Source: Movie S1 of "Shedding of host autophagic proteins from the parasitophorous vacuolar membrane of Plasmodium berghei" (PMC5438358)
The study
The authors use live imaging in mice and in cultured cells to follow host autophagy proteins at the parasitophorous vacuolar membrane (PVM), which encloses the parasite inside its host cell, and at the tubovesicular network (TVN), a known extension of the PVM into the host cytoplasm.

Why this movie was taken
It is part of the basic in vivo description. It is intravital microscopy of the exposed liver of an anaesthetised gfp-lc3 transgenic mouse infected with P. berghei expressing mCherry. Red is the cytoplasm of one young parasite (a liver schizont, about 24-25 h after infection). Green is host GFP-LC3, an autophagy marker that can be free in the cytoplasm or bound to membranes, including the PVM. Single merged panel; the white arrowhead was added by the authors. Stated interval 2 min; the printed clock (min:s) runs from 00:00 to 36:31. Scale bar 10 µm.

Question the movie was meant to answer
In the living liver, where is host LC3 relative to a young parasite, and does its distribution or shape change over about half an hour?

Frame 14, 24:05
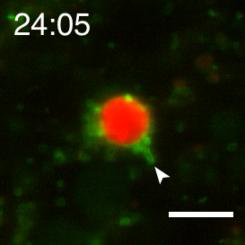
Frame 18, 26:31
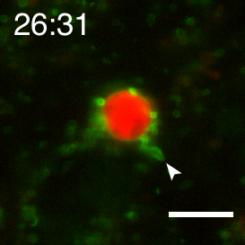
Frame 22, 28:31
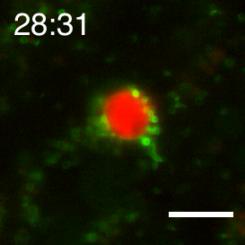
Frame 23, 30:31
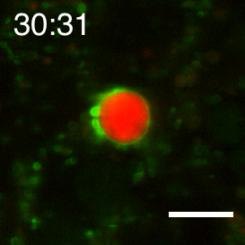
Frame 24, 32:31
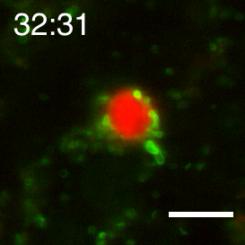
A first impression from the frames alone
A bright LC3 body changes from lying along the parasite to a round bead to a rod pointing outward along the process. Seen: these three frames share a small, soft parasite outline and bright bodies on the same flank, so they probably sample similar depths and can be compared. The body is a two-lobed rod roughly tangential to the border at 20:05, a round bead at the root of a thin strand at 28:31, and an outward rod about 3 µm long leading into a dim loop at 32:31. By 34:31 it is gone from view. Inference: an LC3-rich membrane reservoir or cargo vesicle may feed into, or travel along, the process. A separate vesicle drifting past would look similar.

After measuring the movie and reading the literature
Bright LC3 patch near a parasite's membrane arm
Beside one malaria parasite in a living mouse liver, a bright patch of a host clean-up protein looks like a rod along its surface, then a dot, then a rod in a membrane arm, but focus shifts between pictures mean we cannot tell whether this is one moving object.

Whether this is one moving body cannot be tested in this movie: it has single sections minutes apart, no z-stack and no label on the body. What follows concerns one parasite and one candidate event.

The host protein LC3 forms bright patches around a young malaria parasite, and a membrane arm of the vacuole (the TVN) grows from its lower right side. The three shapes the first reader saw are real in 3 of 3 frames: a tangential rod of 4.2 x 1.9 µm at 20:05, a round bead of 1.7 x 1.4 µm at 28:31, and a radial rod of 2.8 x 1.5 µm at 32:31. They are not repeated frames.

The link between them is weak. Across 17 unique frames, blur of the parasite edge predicts which patches are visible: rho 0.88 for the lower right, -0.92 for the left flank. The body being absent at 34:31 is thus expected from focus. By this measure only 20:05 and 32:31 match in depth. Other beads sit on the same flank and summed brightness is not conserved. In Movie S2 a bright node on a tubule changes from rod to rounder body between frames 5 s apart as focus drops.

Some results go against a pure focus effect. The depth-matched pair differs by about 80 degrees and 1.6 µm. The 28:31 bead is compact, not a blurred rod. At 32:31 the near arm is about twice as bright as before or after (199-218 against about 100). A bead keeps its place in frames 13, 18 and 22. In S2 the node also truly grows. Feeding is not supported: the arm returns to 98-104, then about 85, although one farther shell is slightly higher at 32:31.

My inference is several patches sampled at shifting depth (60%), one patch entering the arm (30%), or an unrelated vesicle (10%). The cause of any movement is untested. The sequence recurs in 0 of 5 other movies; a bright body on or at the root of a tubule is seen in 2 of 5.

The source paper, PMC5438358, skips these frames in Fig. 1a but reports that LC3 patches move into the TVN, backs it with photoconversion in cultured cells and draws it as its model. A review repeats it. What is left as new is only a possible, unproven in vivo sighting of one patch entering one tubule. Fast z-stacks at the arm's base would decide.

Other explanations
(1) One LC3-rich patch really moves and reshapes into the process (the reader's idea), about 30%. For: a bead in 3 of 3 frames 13, 18 and 22 at almost the same parasite-relative place (2.5-2.8, 3.8-4.1 µm); by calculation from centroid and length, the rod's near end in 24 lies close to it; patches moving into the TVN are reported in the source paper. Against: identity untested, gaps of 2-4 min, intensity not conserved, 23 shows no body.
(2) Separate vesicle or autophagosome drifting past, about 10%. For: many ring-like LC3 vesicles in the field. Against: in 24 it is in line with, and as wide as, the dim loop.
(3) Noise, repeated frames or bleaching: excluded as the cause of the three shapes.
(4) Net feeding of LC3 into the process: no lasting rise at 3-4 µm (98-103 before, 98-104 then 84-85 after). The 4-5 µm shell is slightly higher in 24 (109-119 vs 100-103 in 22), a small transient result in favour. Depth changes make this inconclusive rather than disproof.

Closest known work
PMC5438358 (source, opened) is nearest: LC3 patches move into the TVN, are trapped and shed as vesicles, with photoconversion in culture. Left as new: only the unproven possibility of seeing one such patch enter one tubule in vivo at 24 h. PMC5995216 (opened at passages): review of the same model; no such in vivo event in the passages read. PMC8236947 (opened at passages): P. vivax TVN clusters, tubules and vesicles in cultured hepatocytes; cites vesicles moving to and from the PVM; not live LC3 cargo. PMC4518229 (abstract only): motile vacuole tubules in P. berghei blood stages. Gruetzke et al. 2014 (Traffic), the likely primary TVN-dynamics paper, was seen only through citations and not opened.

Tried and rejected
Tracking by conserved intensity: fails (42.7k, 12.5k, 21.1k). Feeding by plateau brightness: no lasting rise, though the same measure detects the body in 24 (199-218), so it can find a filled process. Parasite radius as depth proxy: weak (rho -0.40 with SE). First S2 track (161 frames) jumped at times to another object, gave aspect ratio vs focus rho 0.44; redone in a fixed window, 112 frames, rho 0.55. Not run, cannot be run from these data: z-stack, photoactivation, TVN membrane marker in this cell. Merged, display-scaled 8-bit images, so intensities are relative.

